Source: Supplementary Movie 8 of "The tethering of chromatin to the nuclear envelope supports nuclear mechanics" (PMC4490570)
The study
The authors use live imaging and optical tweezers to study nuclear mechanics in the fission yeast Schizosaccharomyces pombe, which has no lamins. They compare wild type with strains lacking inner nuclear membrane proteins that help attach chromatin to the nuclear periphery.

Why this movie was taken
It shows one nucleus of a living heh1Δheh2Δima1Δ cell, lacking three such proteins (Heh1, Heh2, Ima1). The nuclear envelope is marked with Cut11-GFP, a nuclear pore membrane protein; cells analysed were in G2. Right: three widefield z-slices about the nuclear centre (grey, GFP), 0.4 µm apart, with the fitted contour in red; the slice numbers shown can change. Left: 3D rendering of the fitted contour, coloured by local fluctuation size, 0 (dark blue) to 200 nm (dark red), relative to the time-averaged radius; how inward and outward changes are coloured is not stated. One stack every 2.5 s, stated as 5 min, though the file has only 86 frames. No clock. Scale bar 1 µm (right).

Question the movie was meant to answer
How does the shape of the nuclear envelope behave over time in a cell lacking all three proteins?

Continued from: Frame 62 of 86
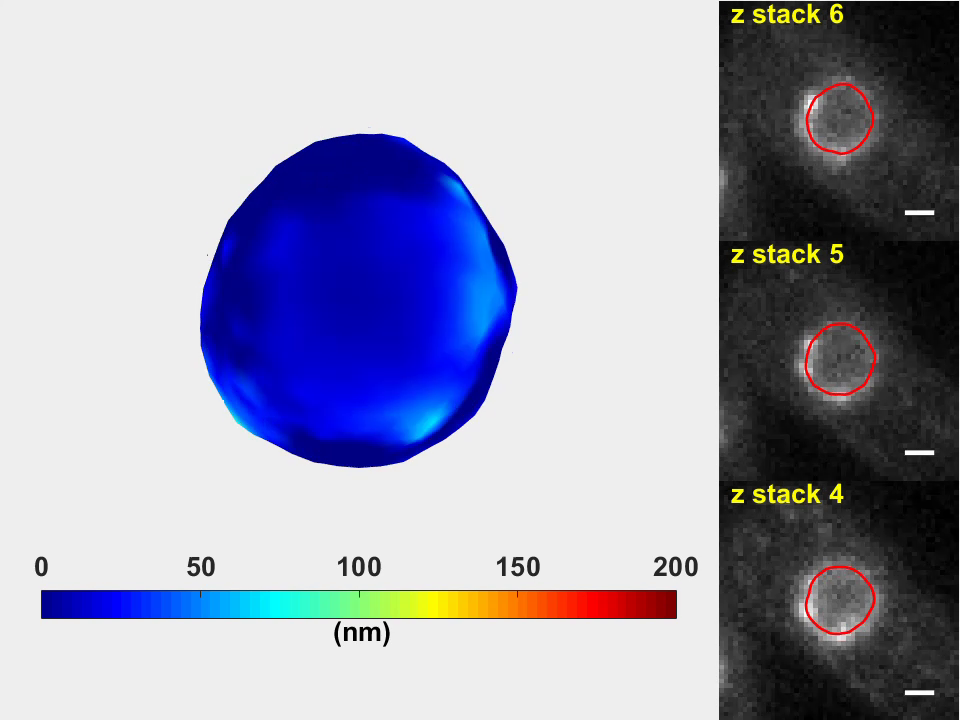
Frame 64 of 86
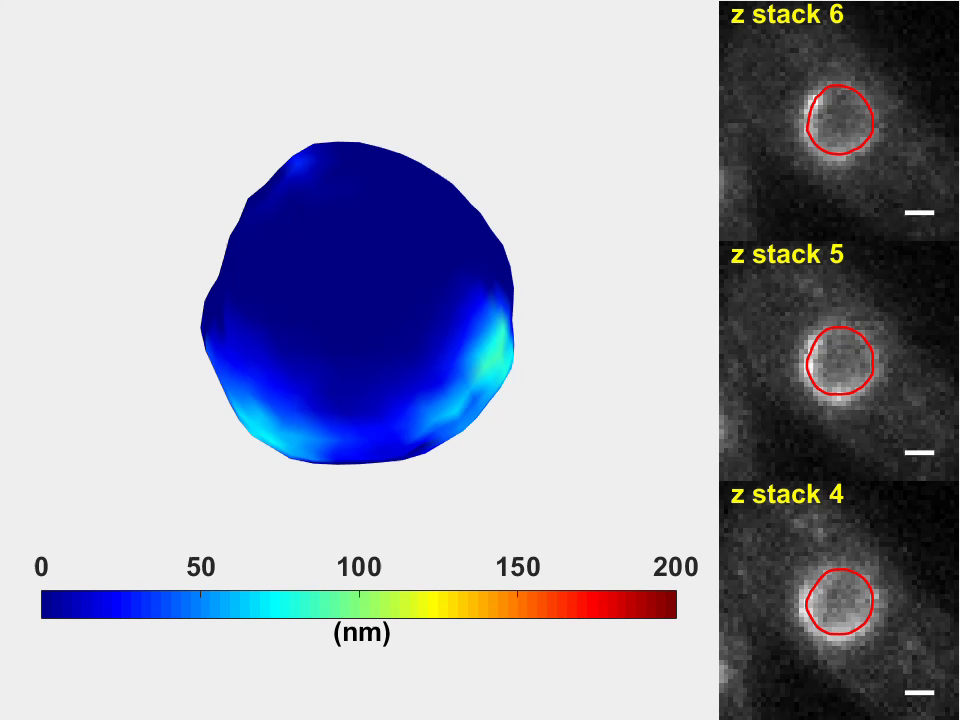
The envelope's quiet state lasts only one time point before it bulges again, now on a new flank. The previous bulge lay between one cell end and one long side; this one lies on the other side of the same cell end. Within 2.5 s, the region between that cell end and the other long side rises from about 50 to 130 nm. Its margin advances by roughly 80 nm while the opposite edge stays put, so this looks like local deformation rather than whole-nucleus movement. By the next time point it has fallen to about 85 nm, and its peak has moved toward the cell end. Meanwhile the long side that bulged earlier rises from about 60 to 70 nm. The long side beside the new bulge retreats by about 100 nm, and the margin facing the opposite cell end flattens and turns slightly concave.

A microtubule bundle pressing on that flattened margin could drive the envelope outward elsewhere, but microtubules are unseen, and chromatin motion could also contribute. The whole outline also shrinks by about 30 nm in mean radius in that last step, too fast for a real volume change, so fitting error or outward movement out of view is probably involved. Bulging on either side of one cell end hints at a recurring force there or at wandering of the bulge along the surface. The Cut11-GFP rim remains closed.

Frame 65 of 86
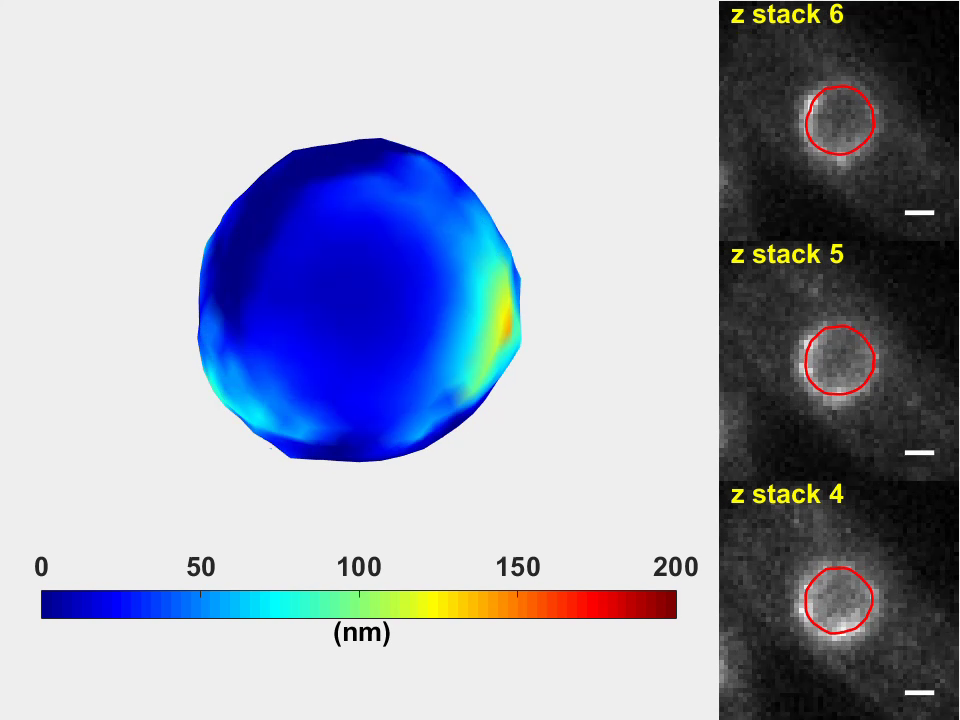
The envelope swells again on its recurrently bulging flank while the dent on the opposite side fills in. Between one cell end and the adjoining long side, displacement climbs from about 85 to 140 nm in 2.5 s, its peak moving back toward the long side. Meanwhile the concave margin facing the other cell end moves outward by roughly 100 nm yet still reads near zero, which fits recovery from an inward displacement that the display clips. The other long side stays near 70 nm.

My suggestion that pressure on that dented margin drove the bulge is now weaker, because the bulge grows as the dent recovers. A separate push or chromatin motion at the flank could act instead. However, the outline enlarges overall, and nuclear volume should barely change this quickly, so fitting error or compensating inward movement out of view probably contributes. The Cut11-GFP rim remains closed.

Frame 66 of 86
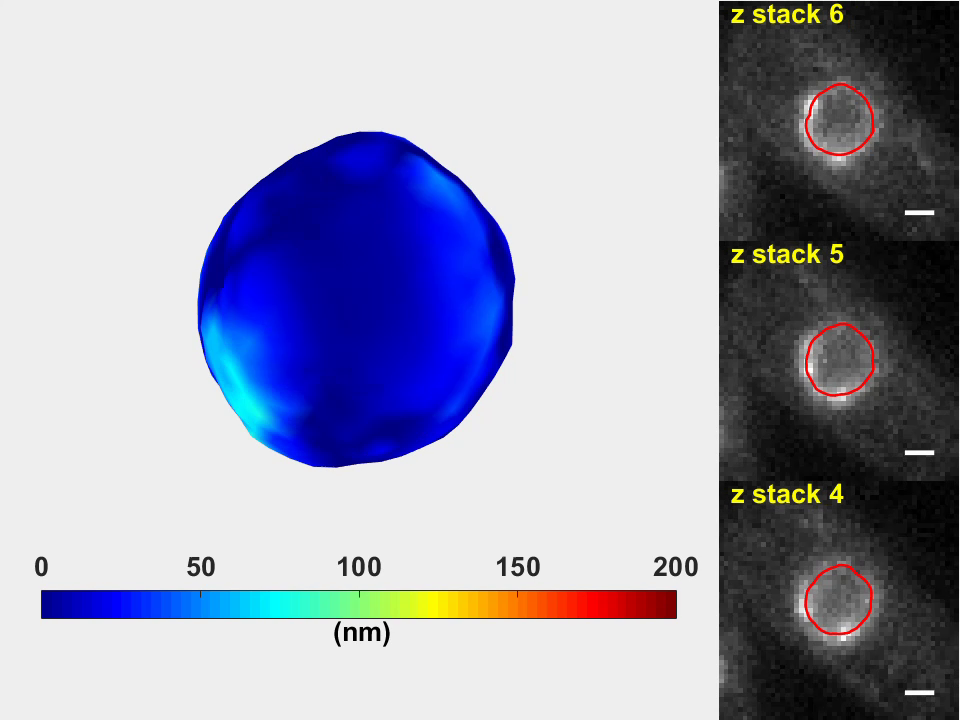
The envelope lets its recurrent bulge collapse. The flank between one cell end and the adjoining long side falls from about 140 to 45 nm in 2.5 s, ending an episode in which it stayed above about 80 nm for three time points. Its margin retreats while the opposite edge barely moves, so this is mainly local recoil, not movement of the whole nucleus. The other long side stays near 70 nm throughout, as it has for several time points, so the two swellings seem to be controlled separately.

The margins on either side of the collapsing flank move outward, by about 50 nm on one side and 20 nm on the other, yet still read low, as expected if clipped inward displacements are recovering. Nuclear contents probably shift into them as membrane tension pulls the bulge back. Loss of a microtubule push or chromatin relaxation could trigger this, but neither is visible, and fitting error could exaggerate a single-step drop. The Cut11-GFP rim remains closed.

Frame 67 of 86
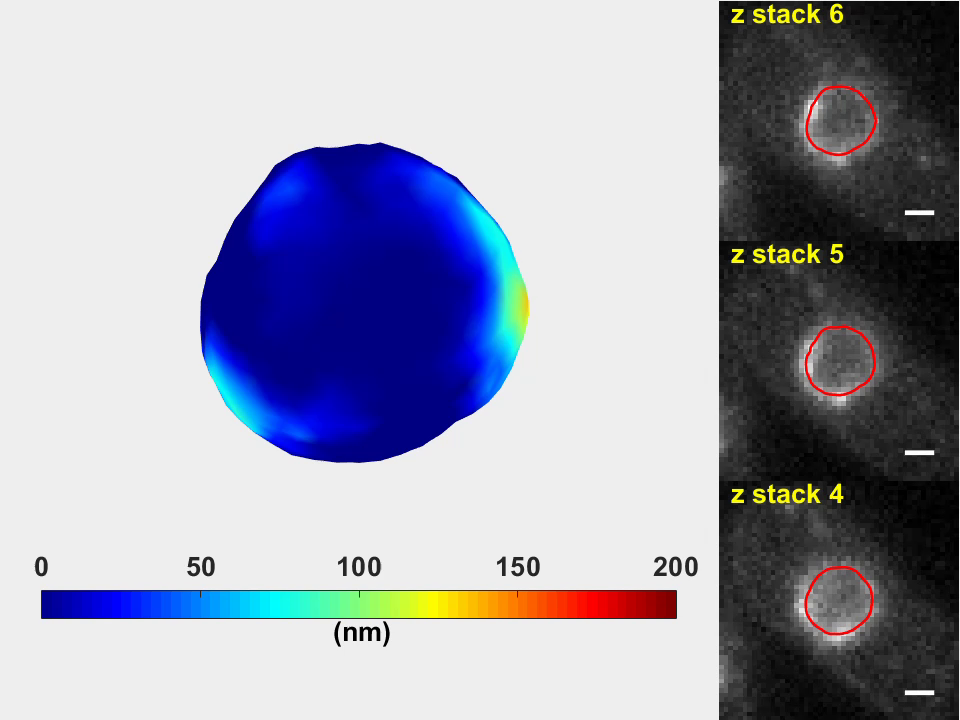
The envelope bulges again on its recurrent flank, so the collapse at the last time point did not end the episode. Between one cell end and the adjoining long side, displacement rises from about 45 to 130 nm in 2.5 s. The margin advances by roughly 90 nm while the opposite edge shifts only about 20 nm the same way, so the bulge is mainly local. The other long side stays near 70 nm, again independent of this flank.

The nucleus also shortens by about 120 nm across the direction of the bulge, its margins drawing in on both sides. Contents displaced by this narrowing could fill the bulge at nearly constant volume.

The drop and return within 5 s fit a single microtubule pushing poorly, because fission yeast microtubules usually grow for tens of seconds before shrinking. Loosely supported membrane fluctuating faster than the sampling, chromatin motion or fitting error fit better, perhaps on top of a slower push. The Cut11-GFP rim remains closed.

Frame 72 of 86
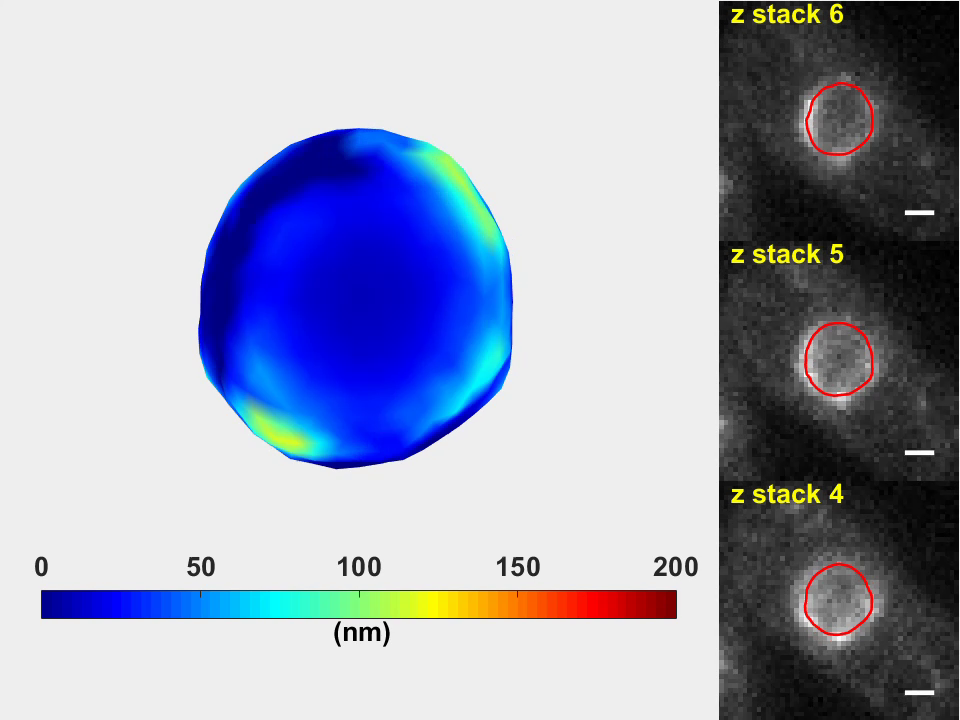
The envelope's recurrent bulge keeps rising and falling, and its peak moves from beside one cell end onto the adjoining long side. Over 12.5 s, displacement there falls from about 130 to 75 nm, climbs to roughly 100 and 110 nm, drops to about 50 nm, then returns to about 110 nm. At that last step the opposite long side also jumps, from roughly 30 to 120 nm, while displacement stays weaker, below about 80 nm, toward both cell ends.

Bulging on both long sides at once cannot come from a whole-nucleus shift: the nucleus widens by about 70 nm across the cell. A squeeze along the cell axis would do this, but the nucleus does not shorten in that direction, so a squeeze fits poorly unless the envelope draws in out of view. The paired bulge also occupies one time point, so fitting error could contribute. The two sides fell together at the start too, so my idea that they are controlled separately is weaker. The repeated rebounds within 5 s still suggest loosely supported membrane, chromatin motion or fitting error more than a single microtubule's growth cycle. The Cut11-GFP rim remains closed.

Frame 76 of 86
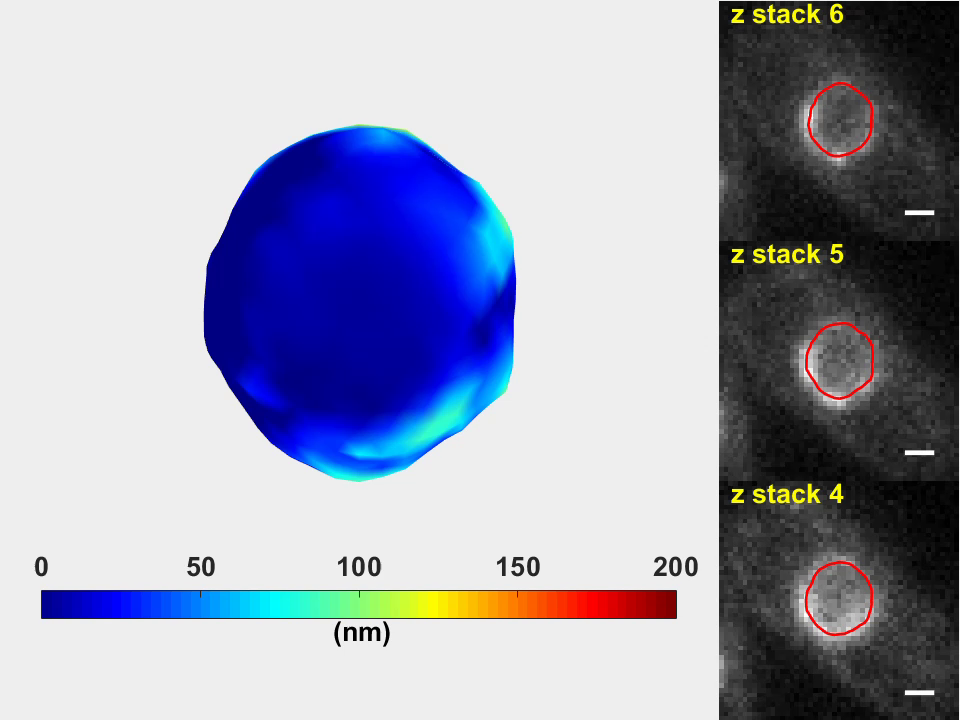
The envelope loses its paired bulge, quiets, then bulges on two sides again within 10 s. The long side that had just jumped to about 120 nm stays near 100-110 nm for one more time point, its peak spreading toward a cell end, while the opposite long side subsides. Most of the surface then falls below about 80 nm. At the next step the first region returns to about 115 nm and the opposite side to about 80 nm. Finally, patches of about 80-100 nm are scattered around the nucleus, and the first long side flattens to near zero.

The pair's return makes a one-off fit less likely, but a simple squeeze along the cell axis fits less well: the nucleus lengthens by about 120 nm obliquely to that axis and keeps this shape over the last two time points. Membrane undulation over moving chromatin, or uneven microtubule forces, could contribute, as could fitting error in the final angular outline. The Cut11-GFP rim remains closed.

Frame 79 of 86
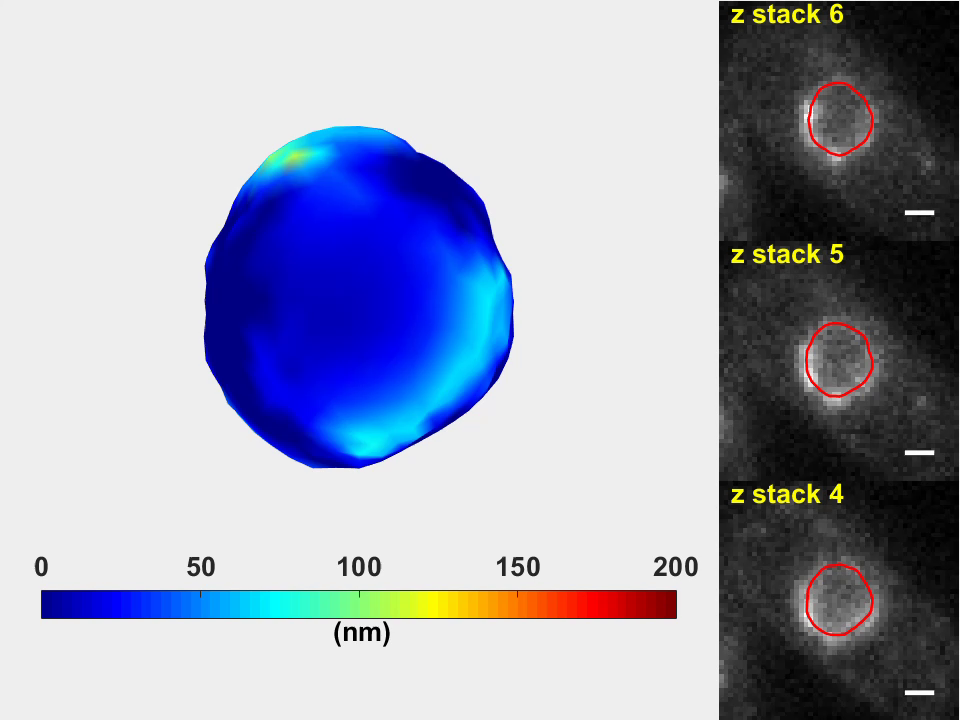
The envelope builds one broad swelling facing a cell end and lets it subside, while the opposite end-facing side starts to bulge. Within 2.5 s the scattered patches give way to an arc that peaks near 130 nm. The arc then becomes a continuous band at about 90-115 nm and declines to about 65-75 nm. The oblique elongation eases over the first 5 s, as the nucleus shortens by roughly 100 nm, so that shape is at least partly reversible, although some elongation returns at the last time point.

In the last 2.5 s, the region facing the other cell end rises to about 110 nm, with an inward notch beside it. Its margin moves outward by about 45 nm while the opposite margin retreats by about 30-50 nm in the same direction, so a small whole-nucleus shift or centring error probably explains much of this switch. Alternating pushes along the cell axis would also move the nucleus this way, but microtubules are unseen. Chromatin motion or membrane undulation could add to it, and fitting error could exaggerate the notch and new patch, seen only once. The Cut11-GFP rim remains closed.

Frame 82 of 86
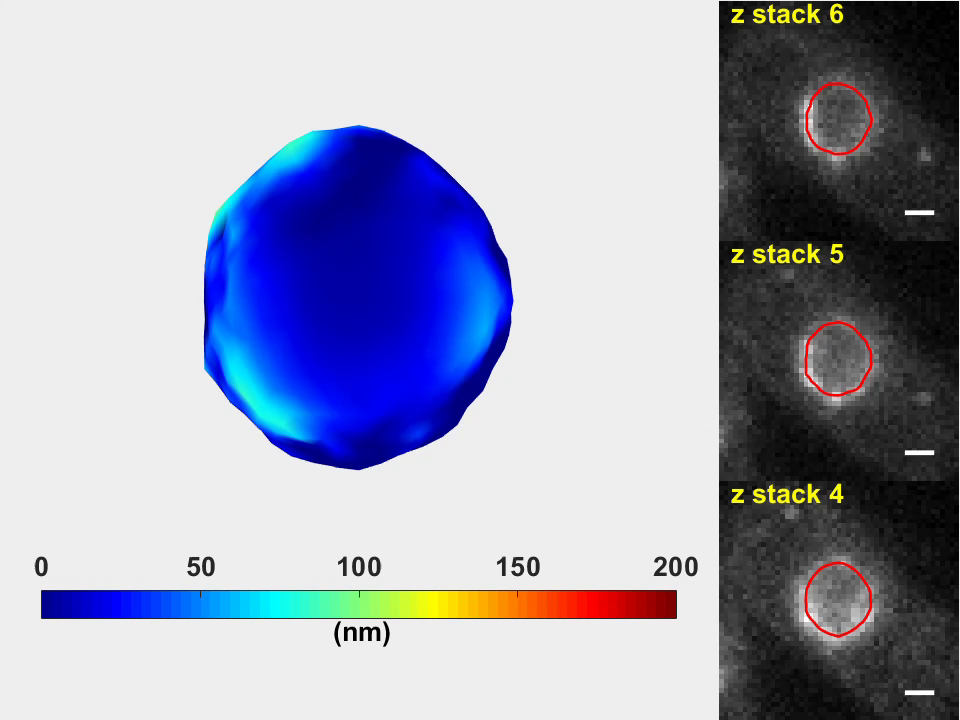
The envelope keeps swelling at both ends of the nucleus, but the peaks wander along its surface and weaken. The band facing one cell end splits within 2.5 s into summits of about 100 and 85 nm. The first then declines to about 50 nm. The second reaches about 105 nm before fading, as an adjoining long side rises to about 80 nm. Facing the other cell end, the swelling shifts away from a briefly concave margin, which then fills out to about 80 nm.

The earlier notch vanished in one step, so it was brief or a fitting error, whereas swelling on that side persisted in shifting form. Membrane undulating over moving chromatin fits this wandering better than one fixed pushing site, although nuclear rotation or several unseen microtubules could contribute. The outline barely retreats where the second summit fades, so fitting or centring error probably exaggerates that loss. The nucleus lengthens a little in the first step and ends about as elongated as it began, roughly 9% longer than wide, its Cut11-GFP rim closed.

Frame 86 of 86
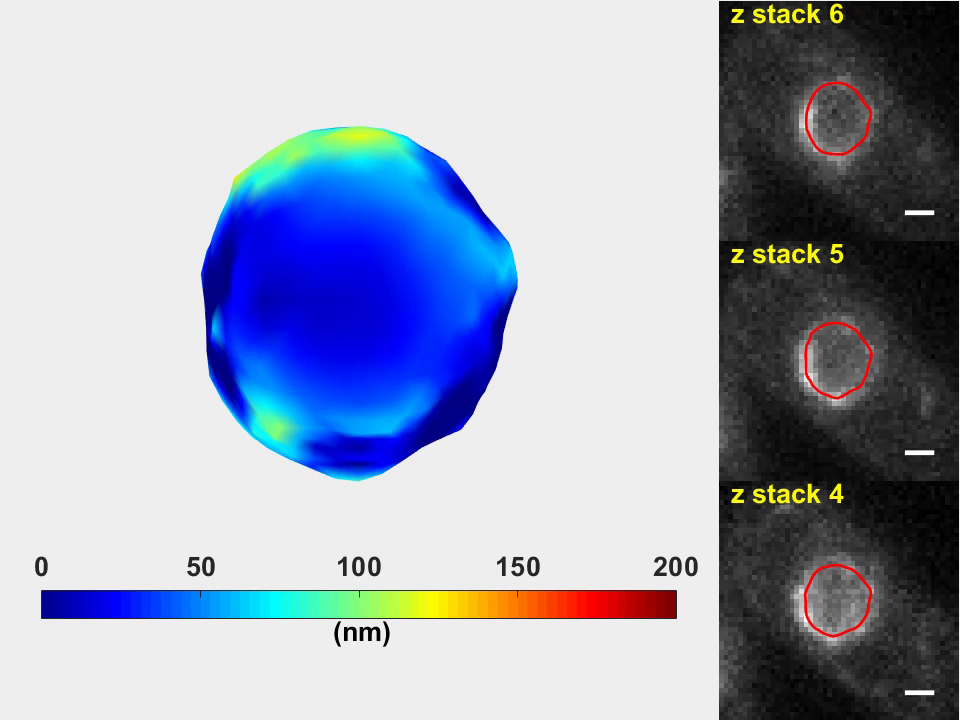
The envelope swells on opposite sides again, and the bulging wanders between and along them until the movie ends. Within 2.5 s the margin between one long side and a cell end rises to about 120 nm, while the side facing the other cell end reaches about 105 nm, then 120 nm. The first fades to roughly 60-90 nm, regains about 110 nm closer to the long side, then weakens. The second drops to about 30-50 nm where it faced the cell end, as a swelling of about 85-90 nm appears beside it toward the adjoining long side. At the last time point it spans both places at about 105-120 nm in a broader arc.

Meanwhile the nucleus lengthens by about 100 nm obliquely to the cell axis and stays so, suggesting a slower shape change beneath the flicker. Uneven microtubule forces or chromatin motion could sustain it; fitting error probably exaggerates the final angular outline.

Over about 3.5 min, this envelope lacking all three proteins bulges repeatedly by 100-160 nm, once briefly to about 180 nm, yet recovers without visible rupture. Its Cut11-GFP rim remains closed. Whether the deletions enlarge these fluctuations requires comparison with wild type.

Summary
The fission yeast nuclear envelope has no lamina, so membrane tension and attached chromatin largely support it, while cytoplasmic microtubules can push it; Heh1, Heh2 and Ima1, which help anchor chromatin, are absent here. In this nucleus the envelope repeatedly swells and recovers over about 3.5 min. One flank bulges for roughly 40 s, mostly by 90-150 nm with a brief peak near 180 nm at 12 s and a lapse to about 50-65 nm at 20-25 s, then collapses by about 50 s. After a quieter spell to about 72 s, larger swellings reappear on several sides, reaching about 160 nm near 85 s. From about 112 to 142 s the nucleus is elongated obliquely to the cell axis, most strongly at 130 s, when its length exceeds its width by nearly 20%. Around 132-148 s a bulge builds beside one cell end, recoils and briefly rebounds. From about 155 s bulging recurs on the other side of that cell end until about 180 s, often changing within 2.5-5 s, then wanders and appears on opposite sides until the end (212 s). Oblique elongation returns near 185 s, eases, and returns by the end. Microtubule pushing, chromatin motion and thermal agitation may all contribute; none is visible.

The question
Without the three proteins, the envelope of this nucleus is shape-unstable but recovers: local bulges of about 100-180 nm rise and fall over seconds to tens of seconds, while the Cut11-GFP rim shows no visible rupture. The movie answers the descriptive question partly. Frames 1-23 show a repeated bulge on one flank and its collapse, 40 the strongly deformed state, 46-57 sustained oblique elongation, 54-62 build-up and recoil, 63-72 rapid recurrence on a second flank, and 76-86 wandering swellings. In the study's wild-type movie, bulges also reach about 180 nm, but they exceed 100 nm in 21 of 86 frames against 38 here, and the contour varies by about 25 nm (standard deviation) against 31 nm. Shape persistence from one time point to the next is similar. Fluctuations are thus more frequent here, not taller, but one nucleus of each strain cannot show that the deletions cause this. Inward displacements are shown as zero, fitting error may inflate single-frame changes, and 2.5 s sampling hides faster motion.

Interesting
First, bulges lasting tens of seconds carry flicker lasting 2.5-5 s. Wild-type microtubules press on the cell tip for about 0.9 min on average (PMC4154295), so they could drive the slow part, acting on loosely supported membrane. I am moderately sure of the slow component, less of the flicker. Faster imaging with labelled tubulin, microtubule depolymerisation and fixed-cell controls for fitting noise would test it.

Second, the favoured bulging site changes: one flank dominates early, the surroundings of one cell end from about 132 s, and nearly the opposite flank from about 155 to 180 s. Force sites or chromatin contacts may have switched, or the nucleus rotated. The change is fairly clear, its cause unknown. Tracking the spindle pole body, a chromatin locus and microtubules alongside the envelope would separate these.

Third, the Cut11-GFP rim stays brighter on one side, up to about twofold (frames 1, 40, 65, 86). Pores might be unevenly distributed, but focus, background or nuclear tilt could explain it, and it could bias the fitted contour. My confidence in a biological cause is low. A second pore marker, a general membrane marker and super-resolution imaging could test it.

